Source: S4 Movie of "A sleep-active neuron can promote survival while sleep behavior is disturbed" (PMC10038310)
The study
The authors express mutant ion channels in RIS to lower or raise its activity, and test what this does to sleep behaviour, nervous system activity and survival in first-stage (L1) larvae arrested by starvation.

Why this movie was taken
It is the wild-type sample in a set of six movies, one per strain. A single unfed larva, after about 48 h of starvation, is free to move in an agarose microchamber (110 x 110 x 10 µm). All neurons express the calcium sensor GCaMP6s (shown in grey, brighter when calcium is higher). Left: the fluorescence image. Right: traces from this worm against time (0 to 3 h), with neuronal activity (the head neurons measured as one combined signal) above and head speed (µm/s) below; the right side is blank in the first frame. The recording lasts 3 h, one image every 10 s; playback shows 1 min per second. There is no scale bar or printed clock.

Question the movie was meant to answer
How do overall neuronal activity and movement vary over 3 h in a starved wild-type larva, and are the two related?

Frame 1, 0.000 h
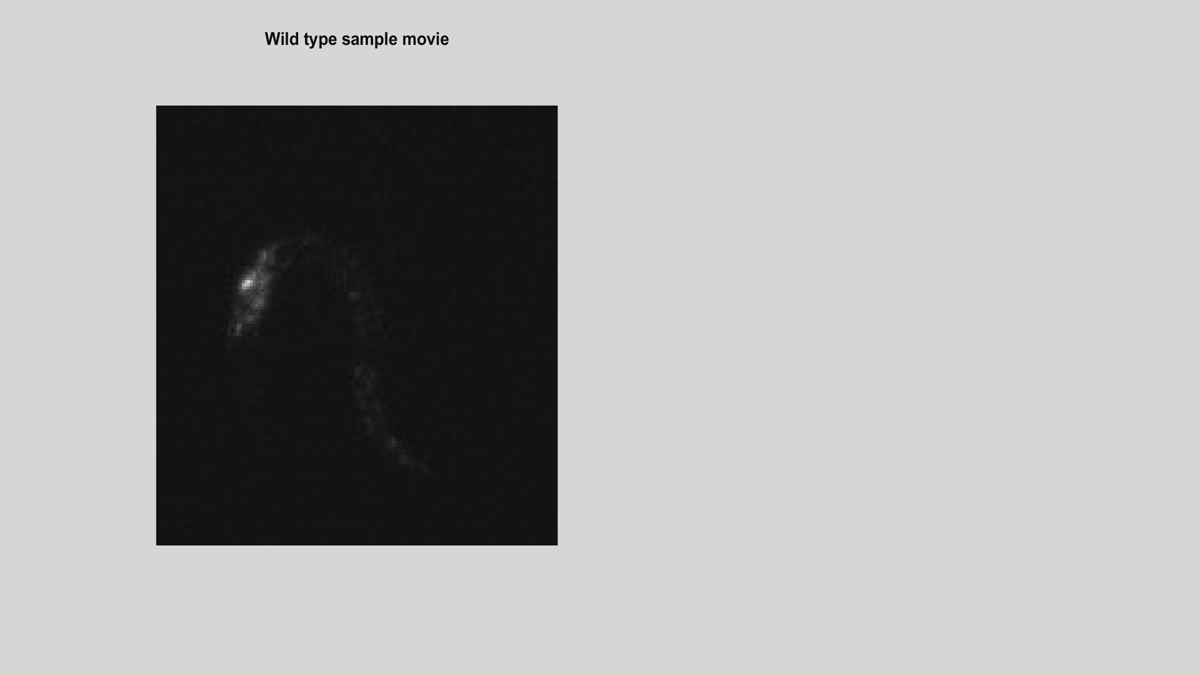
The nervous system of one starved, arrested L1 larva is on view through calcium in all of its neurons at once. An L1 hatches with 222 neurons, most of them packed in head ganglia around the nerve ring, where sensory and interneurons set the behavioural state; motor neurons along the ventral cord pass commands to body-wall muscle. That layout shows here: GCaMP6s is strongest in the crowded head, where one spot stands out, and continues as a faint, punctate trail along the body to the tail. The bright spot could be an active cell, or simply stronger expression or overlapping cells.

In other work, arrested larvae alternate between wakefulness and sleep. RIS, a single head interneuron, depolarizes at sleep onset and releases inhibitory signals, notably FLP-11 neuropeptides, that quieten other neurons and stop movement. RIS cannot be singled out here, so the movie tests its expected outcome: whether combined head activity and head speed fall and rise together over 3 h. At one image per 10 s, it follows states lasting minutes rather than single neuronal events.

The larva now holds a deep body bend, compatible with paused crawling or quiescence. One frame gives neither speed nor a calcium baseline, so sleep or wakefulness cannot yet be assigned.

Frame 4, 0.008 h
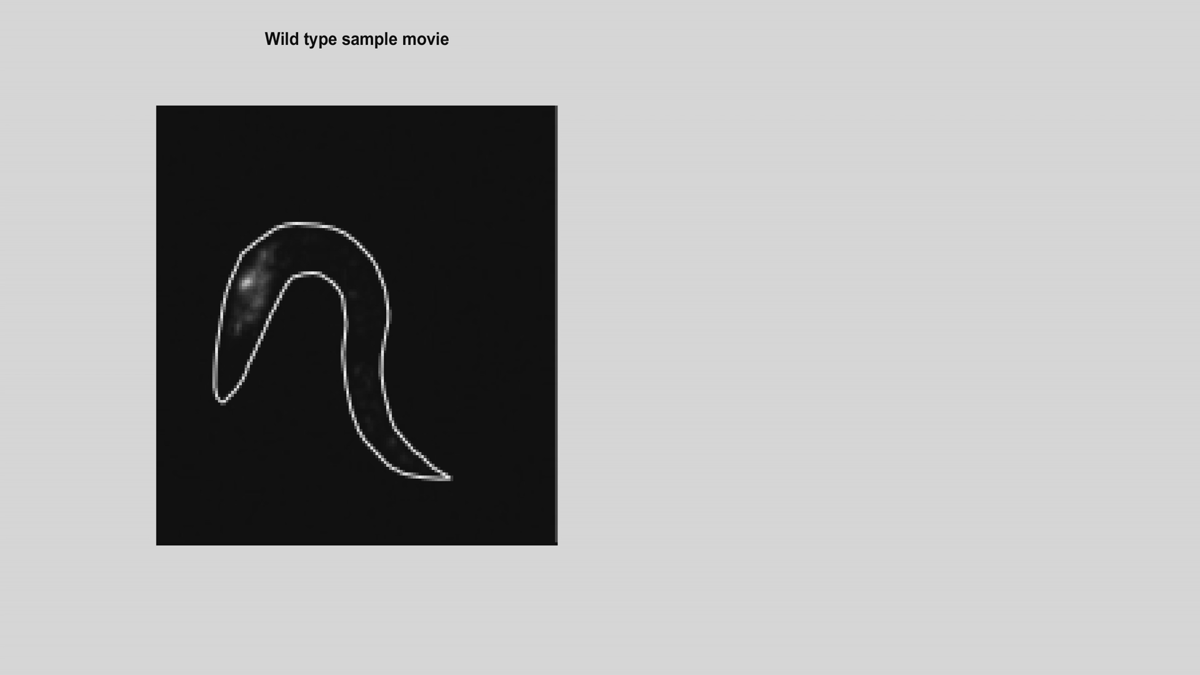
The larva has not visibly moved: its bend, its head ganglia and their brightest spot all keep their places. Nothing here marks a change of behavioural state. The traces have not started and the outline is an added annotation, so this may be the opening image held on screen rather than half a minute of true stillness. The dimmer signal from head to tail probably reflects altered display contrast, not a fall in neuronal calcium.

The outline does place the nervous system within the body. The bright ganglia sit well behind the nose, as expected for neuronal cell bodies clustered around the nerve ring, which encircles the pharynx. The dark tissue ahead of them contains few cell bodies; in C. elegans, sensory neurons send thin dendrites through it to endings at the nose, probably too fine to resolve here. Sleep or wakefulness still cannot be assigned.

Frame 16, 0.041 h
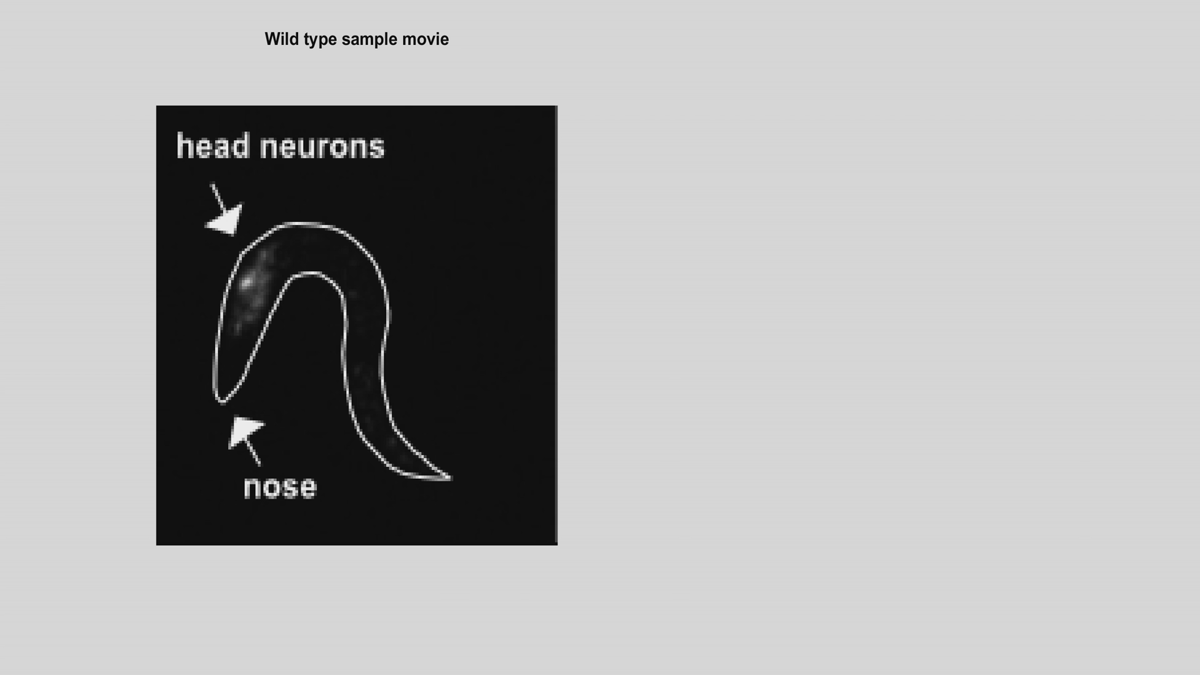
The larva shows no change in posture or neuronal calcium: the body bend, the head ganglia and even the fine pattern of spots within them are the same as before. Only labels have been added, and the traces have still not begun, so this is most likely one image held for annotation. It should not be counted as two minutes of immobility or steady neuronal activity.

The labels confirm the anatomy inferred earlier, with the nose at the blunt tip and the head neurons clustered behind it. This cluster supplies the combined activity signal. Because that signal pools many neurons, it can report a broad rise or fall in activity but will hide cells that do the opposite. If RIS switched on while most other neurons quietened, as known from other work on sleep, the pooled signal would probably still fall.

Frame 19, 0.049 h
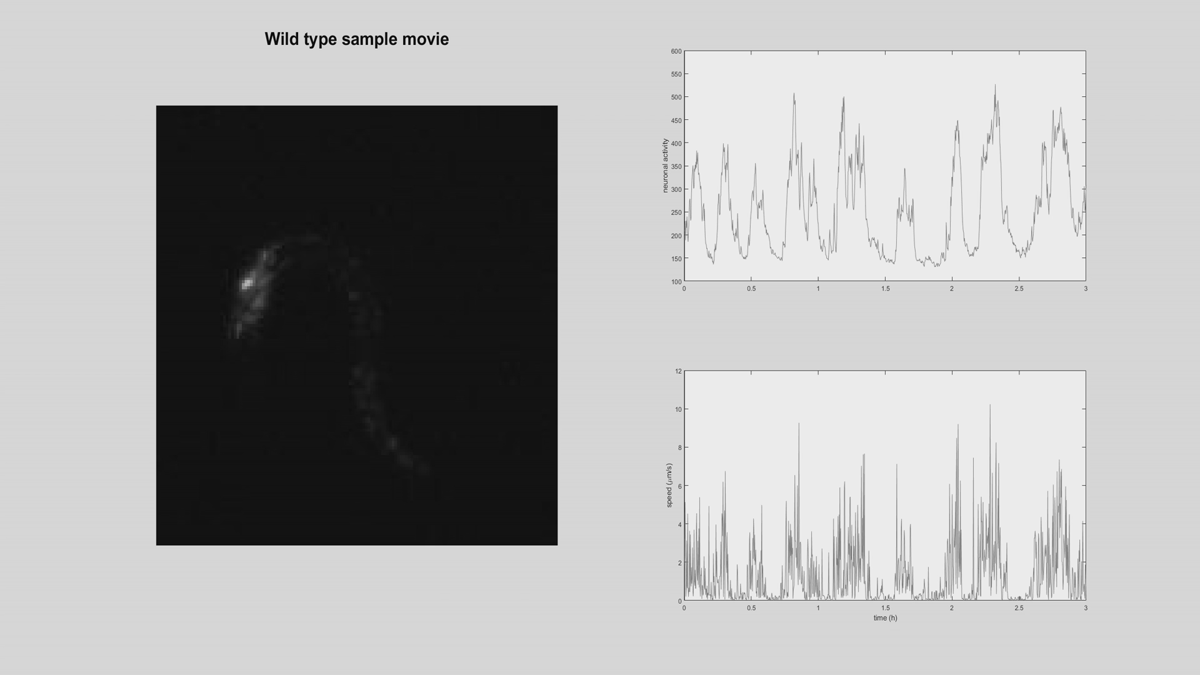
The larva's nervous system switches repeatedly between active and quiet states, and its movement follows. The traces now cover the full 3 h: pooled head-neuron calcium rises from a floor near 135-160 to peaks of about 345-525 roughly nine times, and bursts of head movement largely coincide with these rises (correlation about 0.7). In the steadiest troughs, such as around 0.65-0.7 h and 2.5 h, speed falls almost to zero. These coordinated lows fit sleep bouts; in other arrested L1s, pooled head activity is likewise dampened during quiescence and RIS depolarizes at its onset (PMC6264389). RIS is not measured here and arousability is not tested. The coupling also cannot show direction: neurons drive muscle, while movement feeds back through proprioception, and motion may disturb the signal.

In the image, the larva keeps its opening bend, with calcium signal in its head ganglia and along the body. The traces begin with movement and rising calcium, making wakefulness more likely than the quiescence considered earlier.

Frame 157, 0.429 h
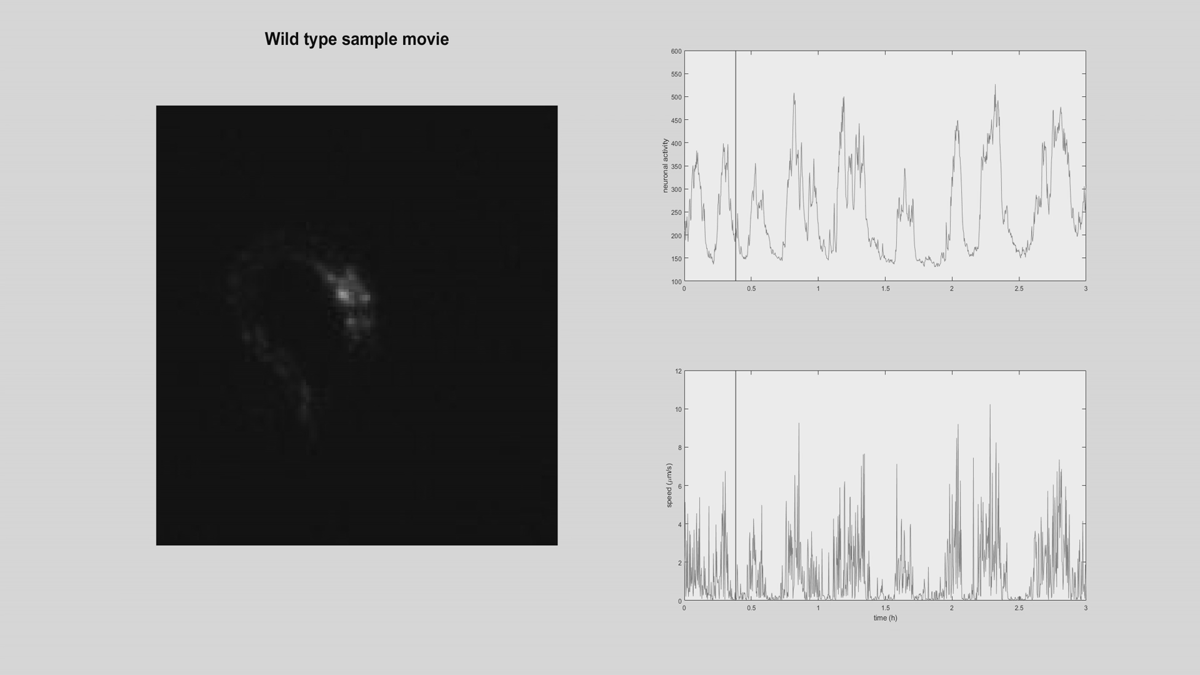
The larva's nervous system goes through two active bouts with a quiet spell between them, and is now settling again. The time marker on the traces reads about 0.38 h, confirming that the opening was a held image. Pooled head calcium peaks near 380 at about 0.1 h, drops to about 140 near 0.22 h, rises to about 400 near 0.3 h and is now falling. Many spots in the head ganglia brighten and dim together, so the swings probably involve much of the head network rather than one cell. During the active bouts the larva also moves around the chamber and changes its bends, and head speed is near zero now.

The quiet spell is not a clean rest. Near 0.19 h the larva abruptly shifts its whole body, with head speed near 5 µm/s, while its head ganglia are dim and pooled calcium is only about 160; it moves again near 0.22 h, about a minute before calcium climbs. A few command and motor neurons may be enough to move it without broad head activation.

Calcium falls over minutes, whereas GCaMP6s decays within seconds, so the network itself is probably winding down. Inhibition by RIS could do this, but so could a loss of arousing drive. The present stillness may be sleep onset or just a pause; the current curled posture cannot decide.

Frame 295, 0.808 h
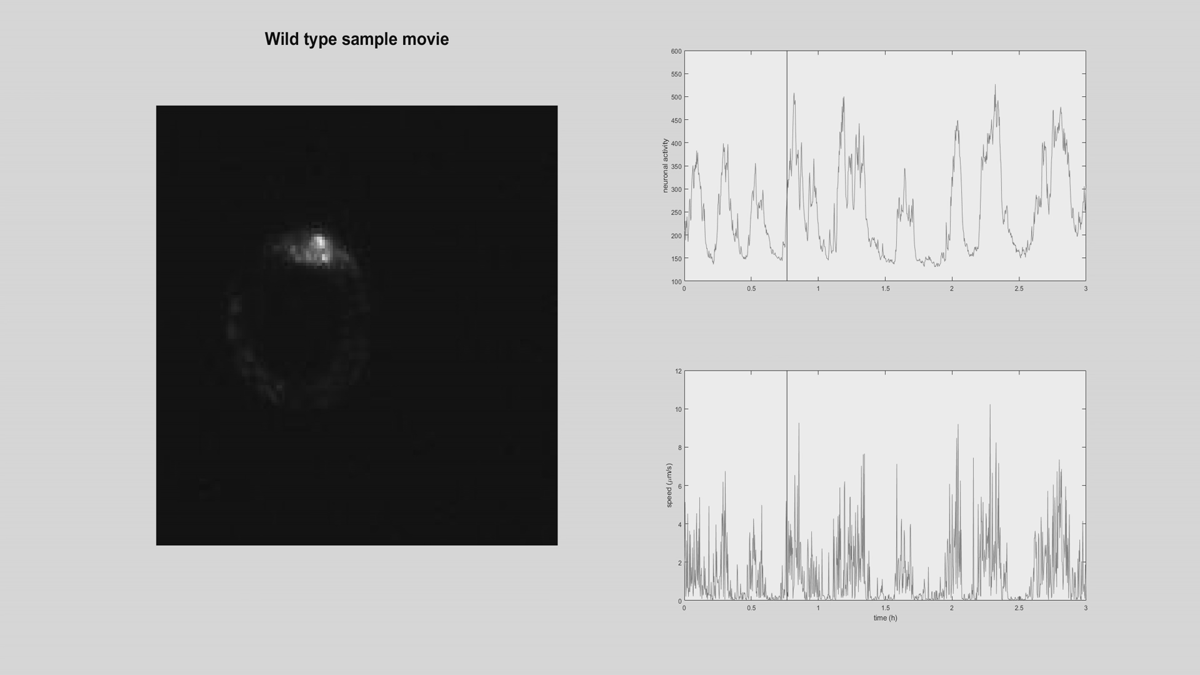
The larva completes another wake-rest cycle and is now waking again. By the time marker, pooled head calcium sinks to about 150 near 0.45 h, peaks around 350 near 0.53 h, then subsides to about 150 by 0.7 h. The larva shifts posture during that first trough, so it was at most a brief or restless pause. The second looks more like sleep: the larva holds the same S-bend for about five minutes while its head ganglia dim and speed stays near zero.

Waking is faster than settling. Calcium climbs steeply just before 0.77 h, many head neurons brighten, speed jumps, and the larva curls almost into a ring, perhaps partly because the chamber is small. Other work describes mutual inhibition between sleep and arousal circuits (PMC7053779); release from RIS inhibition could therefore let activity rebound quickly, although an arousing input is equally possible.

Movement comes first here. The larva starts to leave its S-bend near 0.72 h with calcium still about 150, and broad head activation builds only from about 0.75 h. The few neurons that restart the muscles may be too few to lift the pooled signal, and movement itself could then feed arousal back to the head.

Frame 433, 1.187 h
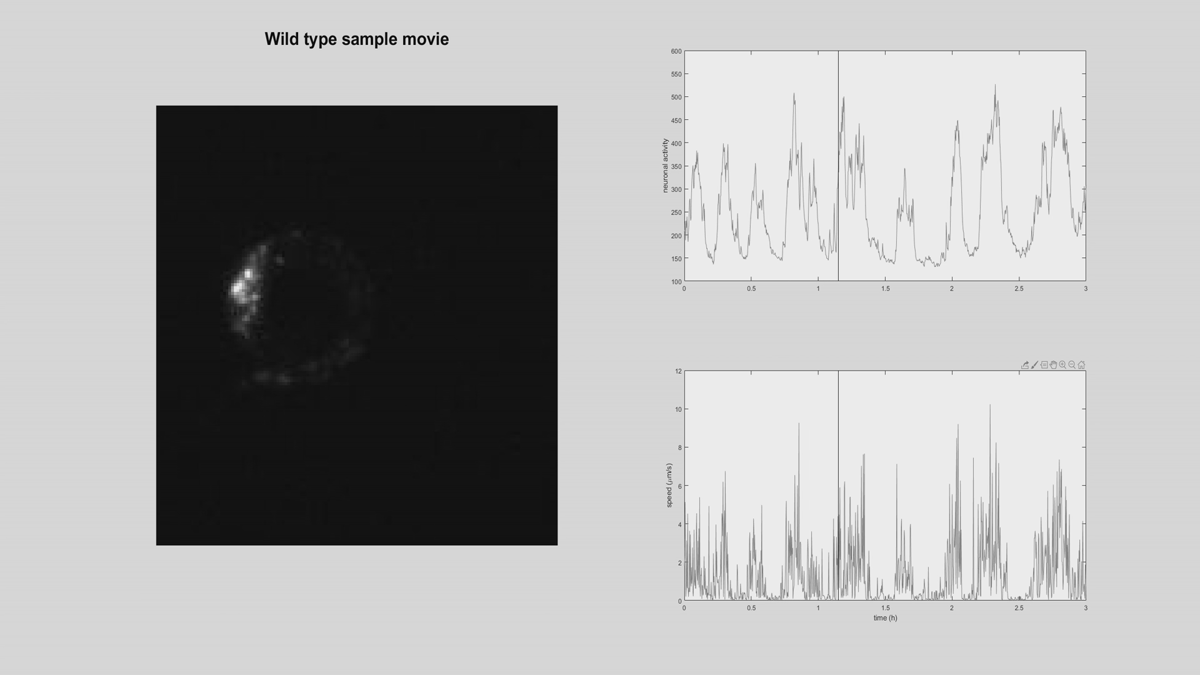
The larva stays awake through a long, uneven bout, settles only briefly, and is now rousing again. Pooled head calcium surges to about 510 near 0.82 h; the fastest head movement, about 9 µm/s, comes two minutes later when calcium has already dropped below 400. Calcium then falls to about 190, rebounds to about 360 near 0.97 h with weaker movement, and subsides to 160-200 by about 1.05 h. This again shows fast waking and slower, stepwise settling, perhaps as sleep-promoting and arousing circuits compete before one prevails.

At the main peak, spots along the body and near the tail brighten as well as the head ganglia, so the activation reaches beyond the head.

The following trough is a doubtful sleep bout, because waking starts and fails twice within it. Near 1.08 h and again near 1.12 h the larva curls abruptly into a near-ring as calcium jumps to about 210 and then 270, and each time it uncurls and calcium falls back below 170. Only the third attempt holds: by the marker, near 1.15 h, head calcium is climbing steeply and movement has resumed. Arousing drive may need to pass a threshold before the whole network switches. The near-ring, probably encouraged by the small chamber, recurs at each attempt.

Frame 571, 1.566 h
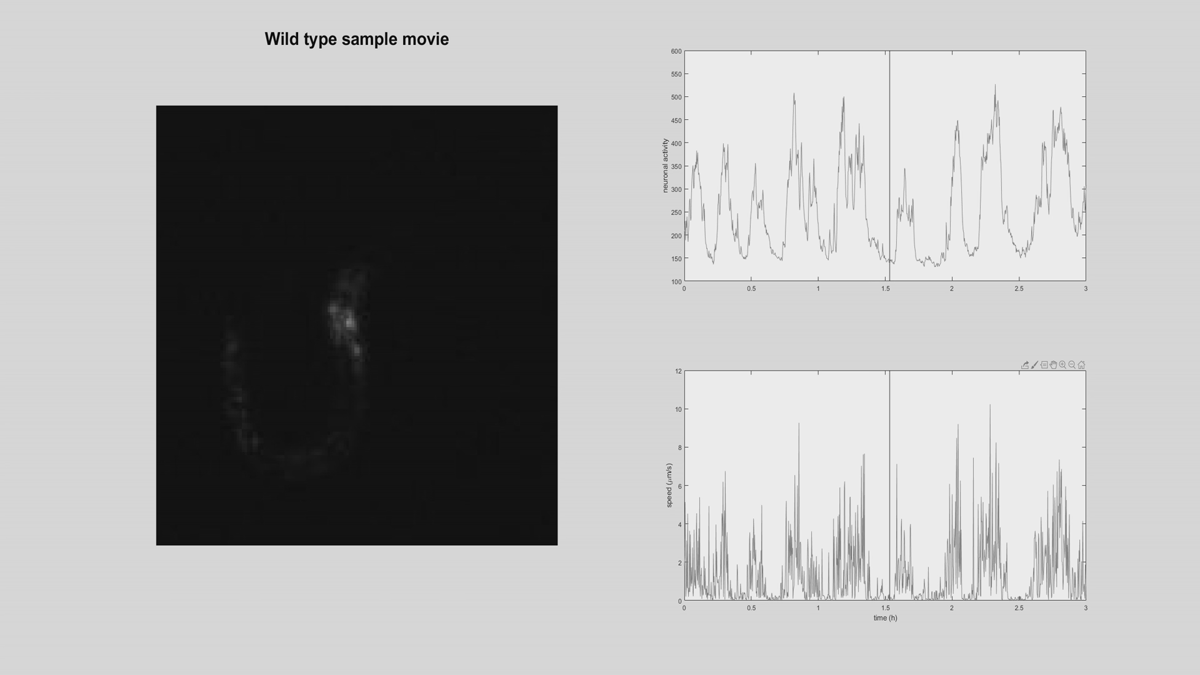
The larva finishes a vigorous waking bout, then enters its most sleep-like state since the long rest near 0.7 h. By the marker, pooled head calcium peaks near 500 just before 1.2 h, dips and rebounds to about 440 near 1.3 h, while the larva uncurls, recurls and crosses the chamber. Calcium then drops from above 400 to below 200 within about three minutes, and speed, near 8 µm/s just before, collapses with it. Settling can therefore be abrupt, not always slow as I suggested earlier; strong RIS inhibition could cause this, as could sudden loss of arousing drive.

A slower decline follows, to about 140 by 1.53 h. The whole head cluster dims, although some spots remain visible, through residual activity or the sensor's resting fluorescence. The larva is not perfectly still: in brief steps near 1.44 and 1.48 h, each over in well under a minute, its hooked body slips backward along its own curve and opens into a U. Between and after these steps it holds its posture. Such sudden shifts look more like short bursts of muscle activity than slow relaxation. In adults, RIS activation freezes body posture with muscle tone kept (PMC6736843), which would fit the held bends.

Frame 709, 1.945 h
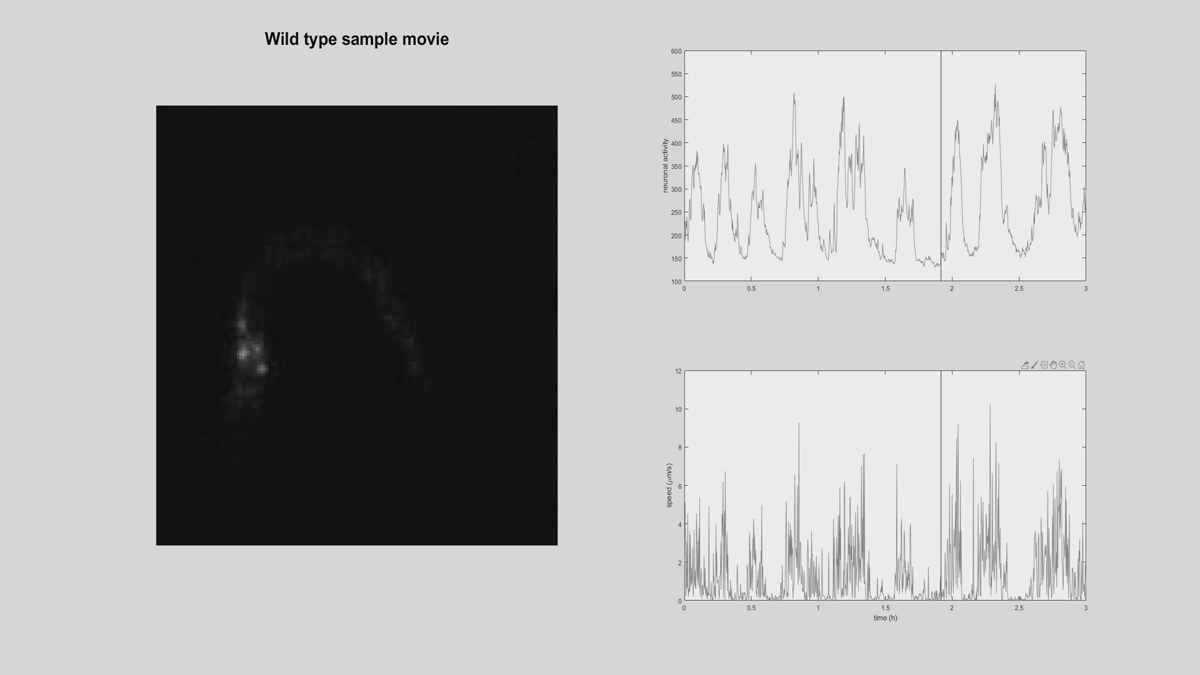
The larva rouses only briefly, then returns to deep quiescence. By the marker, pooled head calcium jumps from about 140 to 345 near 1.64 h, rebounds weakly to about 280 and is back near the floor by 1.75 h. Movement is fastest at the very start, about 7 µm/s near 1.59 h as calcium is only beginning to rise; the larva curls into a ring, straightens its front end, passes through further bends, then stops in a hook. This is the weakest bout so far, as if sleep-promoting inhibition soon regained control or the arousing drive was small.

Calcium then stays near 135-155 for about ten minutes, among the lowest levels so far. A few head spots still stand out, but they are also far dimmer than in the active bouts, falling nearly as much as their neighbours. They are more simply explained by cells rich in sensor than by a sleep-active cell such as RIS switching on.

The posture is fixed at first, then changes in two sudden steps near 1.8 and 1.83 h: the head advances several micrometres each time and the rear body swings, with no broad head activation. After the second, the rear body resettles over a minute or two and the larva lies still for several minutes. The head has just advanced again, near 1.92 h. Weak movement therefore needs few active head neurons. Whether this latest step is the start of waking is not yet clear.

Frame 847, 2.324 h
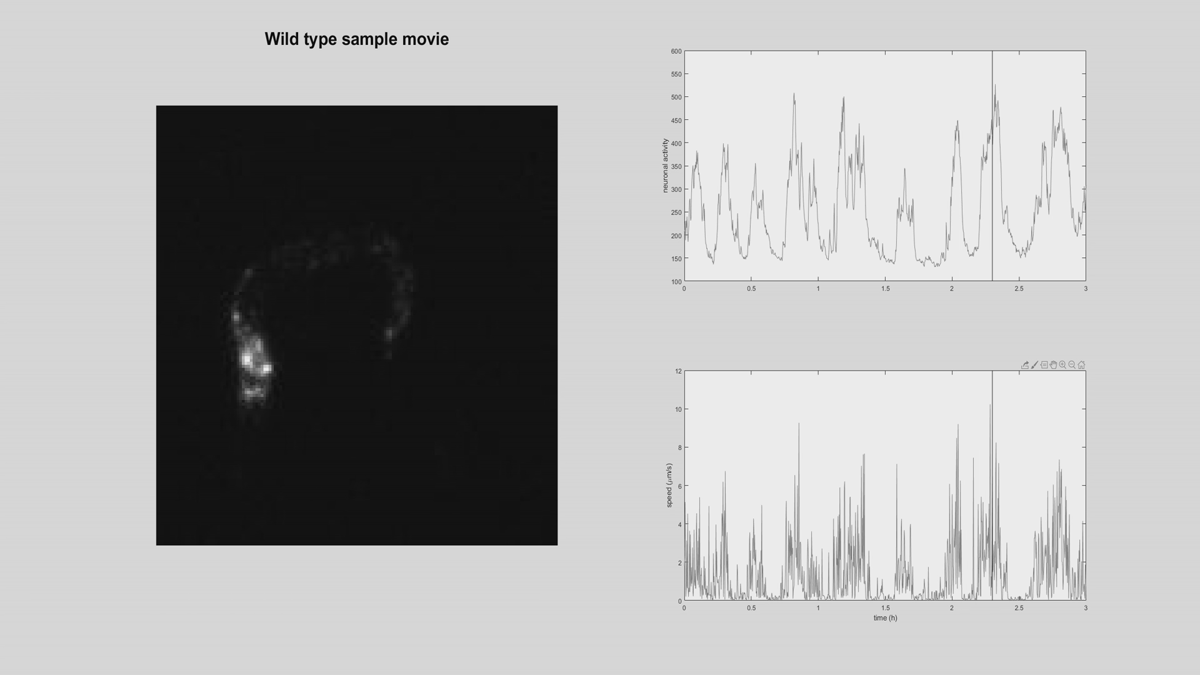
The larva rouses strongly from its deepest rest, quietens for only a few minutes, then launches into another vigorous bout. Movement restarts first: from about 1.92 h the larva shifts repeatedly and curls while pooled calcium is still near 150, and apart from one brief jump to about 225 the sustained climb starts only near 1.98 h. By the marker, calcium then reaches 450 near 2.04 h, with speed near 9 µm/s and the tail ganglia also brightening. The neurons that start movement may thus precede, or even help to trigger, broad head activation, although arousing input could reach both.

Calcium then collapses to about 160, but the larva is not asleep throughout this trough. It holds a bend for about four minutes; then near 2.16 h its speed spikes to about 7 µm/s and its whole body is repositioned while the head ganglia stay dim, after which it is briefly still again. Substantial movement can thus occur without broad head activation, as near 0.19 h, perhaps through a few command and motor neurons. This also argues against motion alone producing the calcium rises.

Calcium begins climbing again by about 2.2 h and is now near 450, just after the fastest head movement of the recording, about 10 µm/s. Sleep-promoting inhibition may have returned only weakly, or fresh arousing input may have overridden it.

